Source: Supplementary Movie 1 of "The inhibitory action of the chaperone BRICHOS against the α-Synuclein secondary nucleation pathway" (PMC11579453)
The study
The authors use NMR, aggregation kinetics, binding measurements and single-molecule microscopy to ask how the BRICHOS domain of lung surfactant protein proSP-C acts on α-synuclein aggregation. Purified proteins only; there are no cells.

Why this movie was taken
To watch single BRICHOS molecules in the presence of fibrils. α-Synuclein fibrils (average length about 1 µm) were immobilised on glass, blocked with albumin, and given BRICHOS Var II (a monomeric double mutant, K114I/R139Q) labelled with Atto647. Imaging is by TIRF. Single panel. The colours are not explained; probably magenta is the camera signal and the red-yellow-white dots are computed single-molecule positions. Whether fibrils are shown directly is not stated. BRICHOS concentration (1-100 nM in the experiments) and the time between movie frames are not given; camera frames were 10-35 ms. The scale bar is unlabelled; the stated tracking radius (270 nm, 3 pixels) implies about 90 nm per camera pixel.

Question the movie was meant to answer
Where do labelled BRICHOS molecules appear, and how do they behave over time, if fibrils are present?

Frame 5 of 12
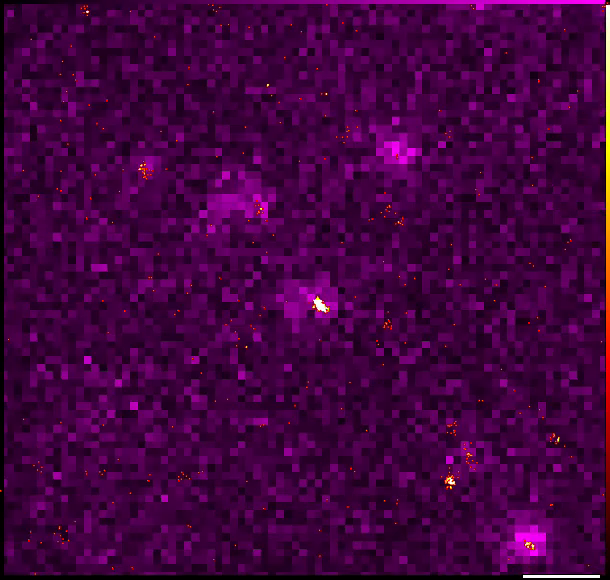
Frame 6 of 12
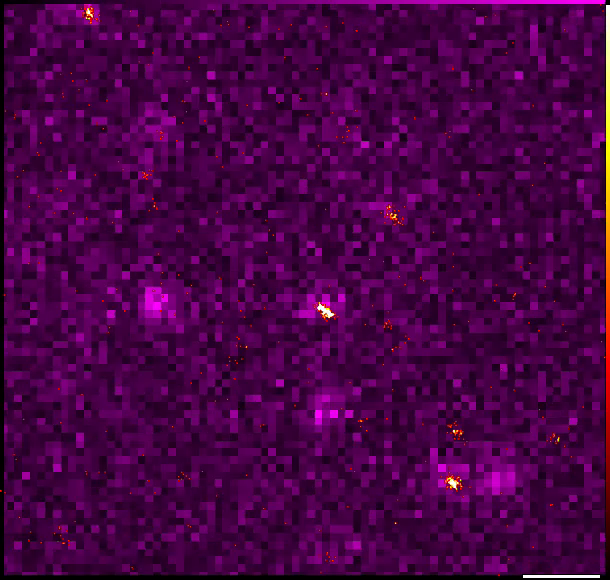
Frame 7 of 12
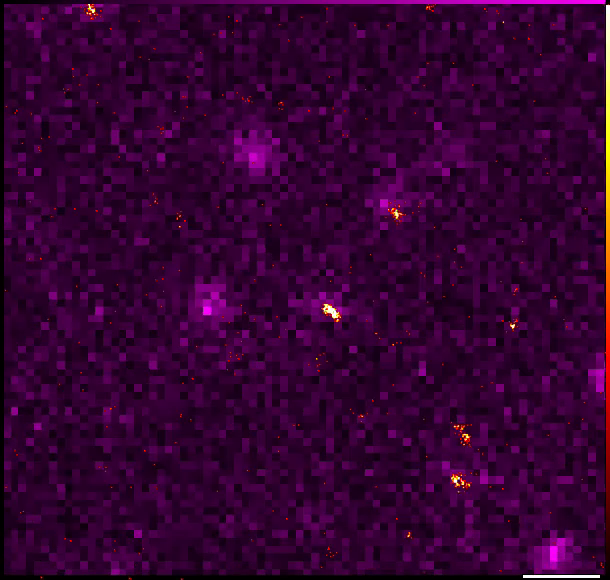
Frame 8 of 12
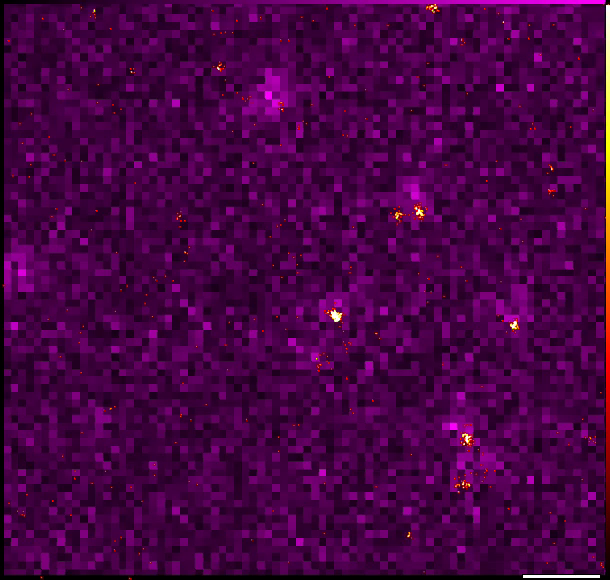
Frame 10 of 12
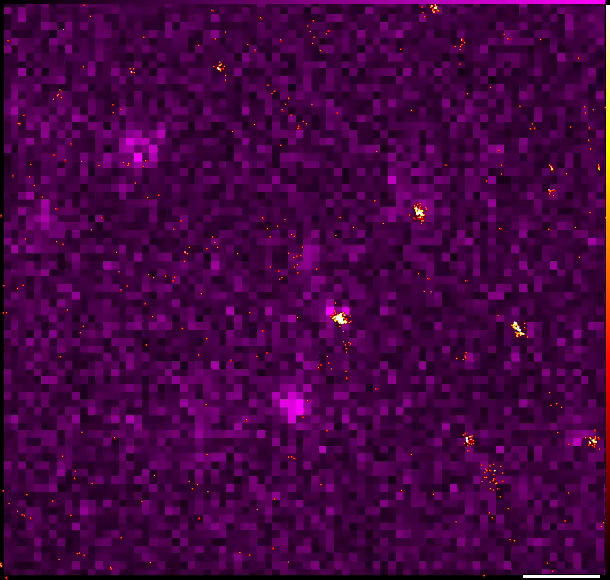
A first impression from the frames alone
Two neighbouring contacts are used in sequence, as if BRICHOS stepped about 0.2 µm. Measured from the central site to remove drift, the cluster in frames 6-7 matches the left member of the frame 8 pair. The cluster left in frame 10 matches the right, newer member. The order is therefore left, both, right, then neither by frame 11. Pooled windows here overlap, so one molecule moving once from left to right would show both clusters in the overlap and only the later one afterwards. The separation is several times the drift per frame, and the central cluster is single in the same window, so drift does not make the pair. This is the clearest candidate in the movie for relocation along a fibril. Loss at one site and an unrelated landing beside it would look the same.

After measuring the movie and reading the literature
Two neighbouring spots light up in turn
In one event in one movie, a labelled chaperone signal lasts a while at one spot, stops, and then appears about 0.2 micrometre away; other, distant spots switched off and on around the same time, so a second molecule landing is at least as likely as a step.

BRICHOS is thought to slow α-synuclein aggregation by roaming along fibrils. The first reader proposed that one pair of contact points shows a molecule stepping about 0.2 µm. The tests that would settle this, following one molecule through raw frames with the fibril visible and a known time base, cannot be run on this movie. What follows concerns one event.

The order is real. Localisations recur in successive frames, so dots are drawn in sliding windows: frames 7 to 10 overlap, 6 and 7 do not. Frame 9, missing from the stills, repeats frame 8's camera image with a later dot window, which lets localisations be sorted in time. Practically all left dots in frames 8 and 9 were already in frame 7; nearly all right dots in frame 8 are absent from 7 and persist in 10. Camera images agree: left is bright in frame 7, right in frame 8. Against the central site the separation is about 19 movie pixels, 0.19-0.25 µm depending on pixel size. Drift does not make the pair: it runs at a different angle from the drift.

Three controls weaken the step reading. First, timing: of 15 dense sites inspected, four others were lit before the handover and essentially off after it, and five others started after it, all well away from the pair. An ending beside a beginning needs no shared molecule. Second, close pairs are not in excess: three against 1.6 expected at random. Third, the dots between the sites, which seemed to mark a passage, are few, and other clusters are equally lopsided. Localisations also thin out at the handover, so a dark gap is plausible, and the left spot was already lit in the separate window of frame 6.

In favour of a step remain the short distance, near-exclusive occupancy and a handover within about a quarter-window. I put one molecule moving at about 0.27 and two independent events at about 0.62.

The source paper already claims movement along fibrils, and one track in Fig. 7b has two dense ends, so a step would be a detail, not a new process. It has some interest because both dwells look static, while the paper discards tracks slower than 0.05 µm²/s and its authors told reviewers that pauses are seen only at fibril ends. Re-examining the discarded static tracks with the fibril channel would show whether BRICHOS pauses and jumps. This movie shows two neighbouring signals in sequence; why is untested.

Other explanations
(1) One molecule relocates about 0.2 µm: about 0.27, resting on 1 event. For: order and near-exclusive occupancy, distance below the 1 µm mean fibril length. Against: coincident timing elsewhere, no excess of pairs, no gradual approach before the handover. The dots between the sites do not help: in slice C, 8 of 17 pixels around the left site (6-16 px from it) lie toward the right site, but other sites are just as lopsided (S 18 of 37, central 9 of 10), and only one separate dot lies between. Static clusters of SD 3-4 px, about 30-50 nm, do not look like free diffusion at 0.1-0.7 µm2/s, which would spread about 0.45 µm or more in 1 s (inference; dwell time unknown). It would have to be pause-jump-pause. (2) The between-dot(s) are blended fits of two simultaneous emitters or left-cluster outliers: likely, and compatible with the main explanation. (3) Drift makes the pair: about 0.02; the pair lies near -5 degrees, the central site's drift axis near 40-48 degrees, and the central site stays single. (4) Moving fibril, or blinking of two fixed molecules: about 0.09 together, untestable here.

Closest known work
Nearest opened: PMC11579453 (the source). Same: relocation along fibrils is its main claim, with a similar two-ended track in Fig. 7b. Left as new: only this ordered pair of static dwells, whose cause is untested. PMC8028046 (opened, passages): monomeric proSP-C BRICHOS binds Aβ42 fibrils; no tracking in those passages. PMC11079572 (opened, passages): simulated peptides adsorb to and diffuse along a fibril surface; other molecules, simulation only. PMC12723734 (opened, passages): transient dye binding on curli, where blinking and binding are hard to separate; no steps. PMC4161299 (PTEN hopping on membranes) and PMC4742970 (hopping of a repair protein on DNA): abstract openings only; other surfaces.

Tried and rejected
Drift as the cause of the pair: rejected by time slices and by axis. My earlier statement that the other two close pairs are drift-stretched is withdrawn: their axes are 61 and 74 degrees against a drift axis of 40-48, so that is possible for the first and doubtful for the second. My earlier weight on a 'bridge' of intermediate dots is withdrawn: the same asymmetry occurs at other sites. My earlier claim that the left spot was also used in frames 3 and 5 is withdrawn: those clusters are about 12-13 px off after subtracting the central site; only frame 6 is close. Frozen frame: frames 8-9 share a camera image but not dot windows. First cluster count gave duplicate peaks and was discarded. Absolute gap and speed: not recoverable. Six literature searches found no tracking of a chaperone on fibrils other than the source.

